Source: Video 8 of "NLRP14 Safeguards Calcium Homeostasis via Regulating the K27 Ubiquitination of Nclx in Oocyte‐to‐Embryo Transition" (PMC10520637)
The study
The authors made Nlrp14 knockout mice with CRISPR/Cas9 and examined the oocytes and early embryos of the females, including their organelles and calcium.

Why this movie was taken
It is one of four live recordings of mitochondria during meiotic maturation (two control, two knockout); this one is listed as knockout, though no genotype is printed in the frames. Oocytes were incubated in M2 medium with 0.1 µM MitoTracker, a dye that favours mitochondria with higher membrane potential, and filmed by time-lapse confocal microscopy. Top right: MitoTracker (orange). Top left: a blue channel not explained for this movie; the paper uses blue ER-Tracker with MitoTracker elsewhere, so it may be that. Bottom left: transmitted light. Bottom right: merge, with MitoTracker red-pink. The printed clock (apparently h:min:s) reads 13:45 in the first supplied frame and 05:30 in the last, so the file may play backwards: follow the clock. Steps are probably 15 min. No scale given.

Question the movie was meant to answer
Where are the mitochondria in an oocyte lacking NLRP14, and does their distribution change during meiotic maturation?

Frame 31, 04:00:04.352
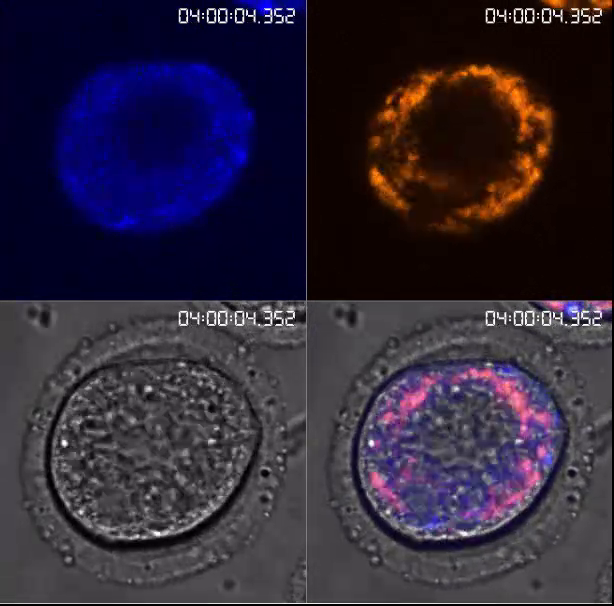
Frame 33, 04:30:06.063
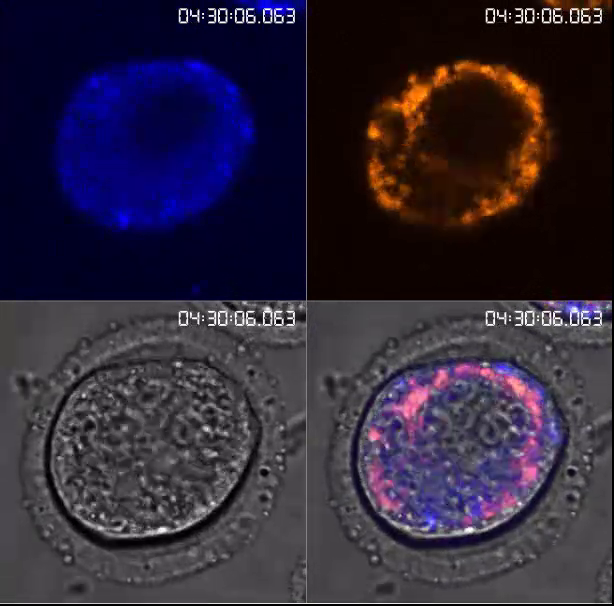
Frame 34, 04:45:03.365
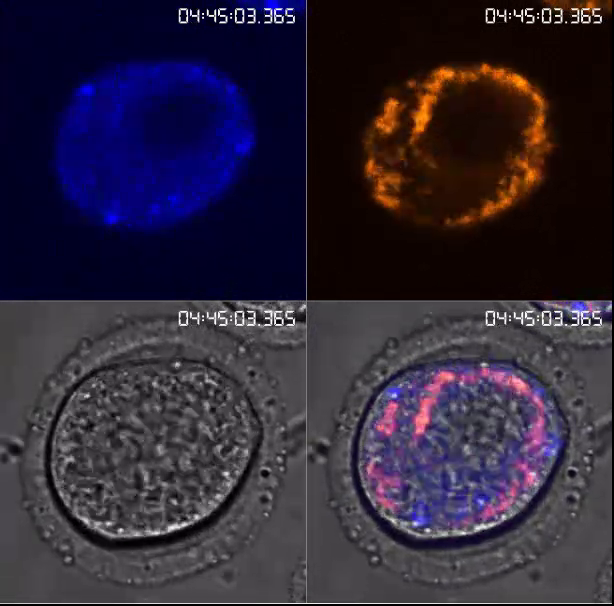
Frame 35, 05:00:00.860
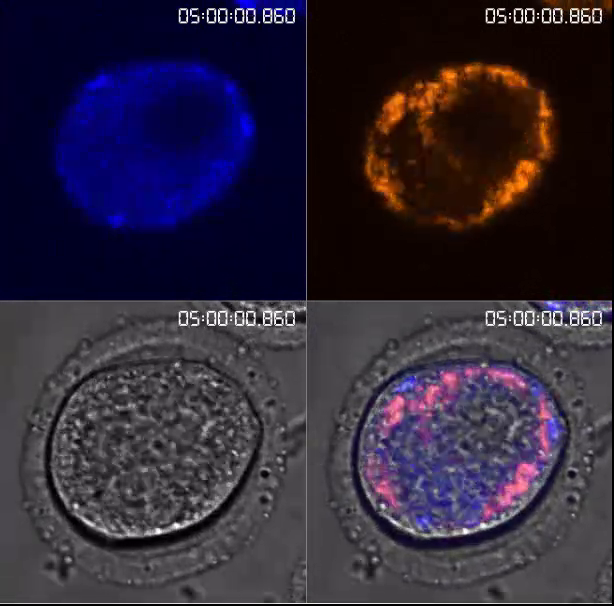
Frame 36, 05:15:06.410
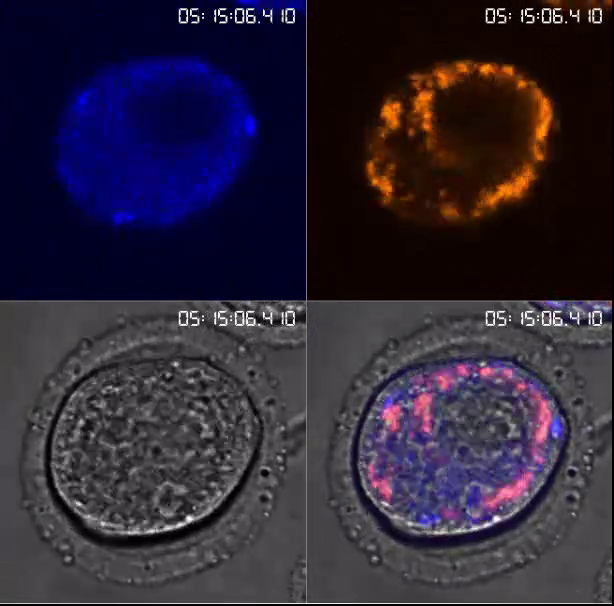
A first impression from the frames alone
A probable spindle region moves off centre without a closed mitochondrial ring. Seen: the second-channel void goes from about 0.2 to 0.4 of the oocyte's radius off centre between 04:15 and 05:00, steadily and in one direction, then stops. In this plane, inner mitochondria form only a partial strand behind it, and the wider interior stays poor in MitoTracker. Known: mitochondria usually ring the first spindle in mouse oocytes, and a build-up of mitochondria behind the spindle is proposed to make actin-driven movement directional (PMC6959240). Inference: if the void is the spindle region, a partial trailing strand, or no mitochondria at all, may be enough for directed movement in this oocyte, which is listed as lacking NLRP14. The alternatives are an eccentric nucleus just out of plane, or a ring of weakly polarised mitochondria that the dye misses.

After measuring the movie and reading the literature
Spindle-like zone shifts despite mostly edge-bound mitochondria
In one mouse egg cell listed as lacking NLRP14, a clear zone that is probably the division spindle moved from near the centre toward the edge in about 75 minutes, although most dye-labelled mitochondria lay near the cell edge and only a broken strand was seen behind it; what drives the move was not tested.

Tests this claim needs and could not get come first: there is no chromatin, tubulin, actin or potential-independent mitochondrial label, no z-stack and no perturbation. Cause is therefore untested.

During the first meiotic division a mouse oocyte moves its spindle from the centre to the edge. In normal oocytes mitochondria gather round the spindle, then stay behind it while the front empties (PMC6959240).

The movement is real. The organelle-poor zone in the blue channel stays 0.13-0.17 radii off centre from 01:45 to 03:45, moves to 0.39 by 05:00 and stops. Nine settings agree on a net shift of about 0.38 radii, without matching in-plane rotation; it is visible by eye. The MitoTracker-poor interior itself stays near the centre.

That the zone is the spindle region is inferred. In the control of Video 7 a nucleus breaks down, a similar zone re-forms and moves out, more slowly. Video 6, the other knockout, also shows a void moving off centre. The main oocyte shows no nucleus in transmitted light and later has a polar-body-like object, although about 120 degrees from the void's heading after eight unfilmed hours.

In this plane the rear half of the void's surround is only about 57% covered by bright label, with a broken strand. The Video 7 control reaches 92-100% from 04:45, and its rear is denser than its front (1.4-2.1, against 0.69-0.82 here). Several measurements soften this contrast: the control's rear was only 33-58% covered early in its own move; the low ratio here was present before the move; rear cover here rose at onset; and the two voids differ in size. The poorly covered rear is seen in 1 of 4 movies and 1 of 2 knockouts.

So the narrow claim stands: one oocyte's probable spindle region moved with incomplete dye-positive mitochondria behind it in one plane. The wider reading, that a partial strand or no mitochondria is enough, is not established. The dye favours high potential, which the paper reports to be reduced in this knockout, and deep signal is not zero.

The source paper already says knockout mitochondria stay subcortical while polar body extrusion and spindles are normal (Figs 5 and S3), so the dissociation is implicit. The nearest paper opened is the Miro1 knockout, with only limited mitochondrial gathering at the spindle in 46% of oocytes and 73% polar body extrusion overall. What remains new is a measured path in one oocyte: a new case of a known kind.

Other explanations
(a) A perispindle mitochondrial population of low potential or not yet dye-loaded (35-45%; compatible with the void being the spindle). For: potential-favouring dye; paper reports lower potential in this knockout (Fig. 5C, E); dim signal fills the area below the void at high gain; labelling starts as a thin rim and keeps changing. Against: Video 7, described under the same protocol, labels deep mitochondria. Untested.
(b) Inner mitochondria above or below the plane (about 35%; also compatible). For: single plane. Against: the gap persists over seven frames. Untested.
(c) Intact eccentric nucleus (about 7%). For: no chromatin label; breakdown itself is not seen here. Against: no nucleolus in transmitted light, timing like post-breakdown migration in Video 7, polar-body-like object later.
(d) Out-of-plane rolling that brings an already eccentric void into view (about 10%). Against: stable outline, cortical pattern correlates near zero rotation, void area falls instead of rising. Not excluded; the test only measures in-plane rotation.
(e) Segmentation, drift or compression artefact (under 3%). Against: nine settings agree and the move is visible by eye.

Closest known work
Nearest: PMC9619047 (opened), oocyte-specific Miro1 knockout. Mitochondria collect at the perinuclear region and cortex; in 46% of 41 oocytes clusters stay in place with only limited aggregation at the spindle, and polar body extrusion is 72.9% vs 93.1% in controls. Same: cortical/clustered mitochondria, weak gathering at the spindle, most oocytes still divide. Differs: the gene; in the passages read, spindle path is not compared with front/rear mitochondria.
PMC6959240 (opened): mitochondria gather round the spindle, then become asymmetric, front devoid and rear rich; myosin Vb tail, which reduces the accumulation, significantly reduces migration (so it predicts the opposite of the strong claim). Same: void moving with a trailing mitochondrial component. Differs: here the rear is incomplete in this plane and the cortical band leads.
PMC11095938, PMC8962687, PMC8077531: abstracts only, actin regulators of spindle migration; none describes NLRP14.
Left as new: a measured void path and front/rear label comparison in one NLRP14-listed oocyte.

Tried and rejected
MitoTracker void as the migration marker in the main movie: it covers 0.35-0.57 of the section and stays at 0.05-0.11R, so it does NOT follow the blue void; the reported migration therefore rests on the blue channel alone, with the strand as its only counterpart in MitoTracker. Video 6 sector cover (1.00 throughout) is not comparable because its void was segmented from MitoTracker itself; only images, deep-rear level (0.58-0.76) and density ratio were used, and these too carry that bias. Video 6 void position is not monotonic (0.21, 0.09, 0.38, 0.44, then back to 0.30R). Rear/front total signal (1.1-2.7) rejected as evidence of trailing accumulation because the rear area grows as the void moves. Whole-cell in-plane rotation tested and rejected. Video 5 viewed only: its void changes side, and no migration distance was measured. Transmitted light gave no spindle outline.

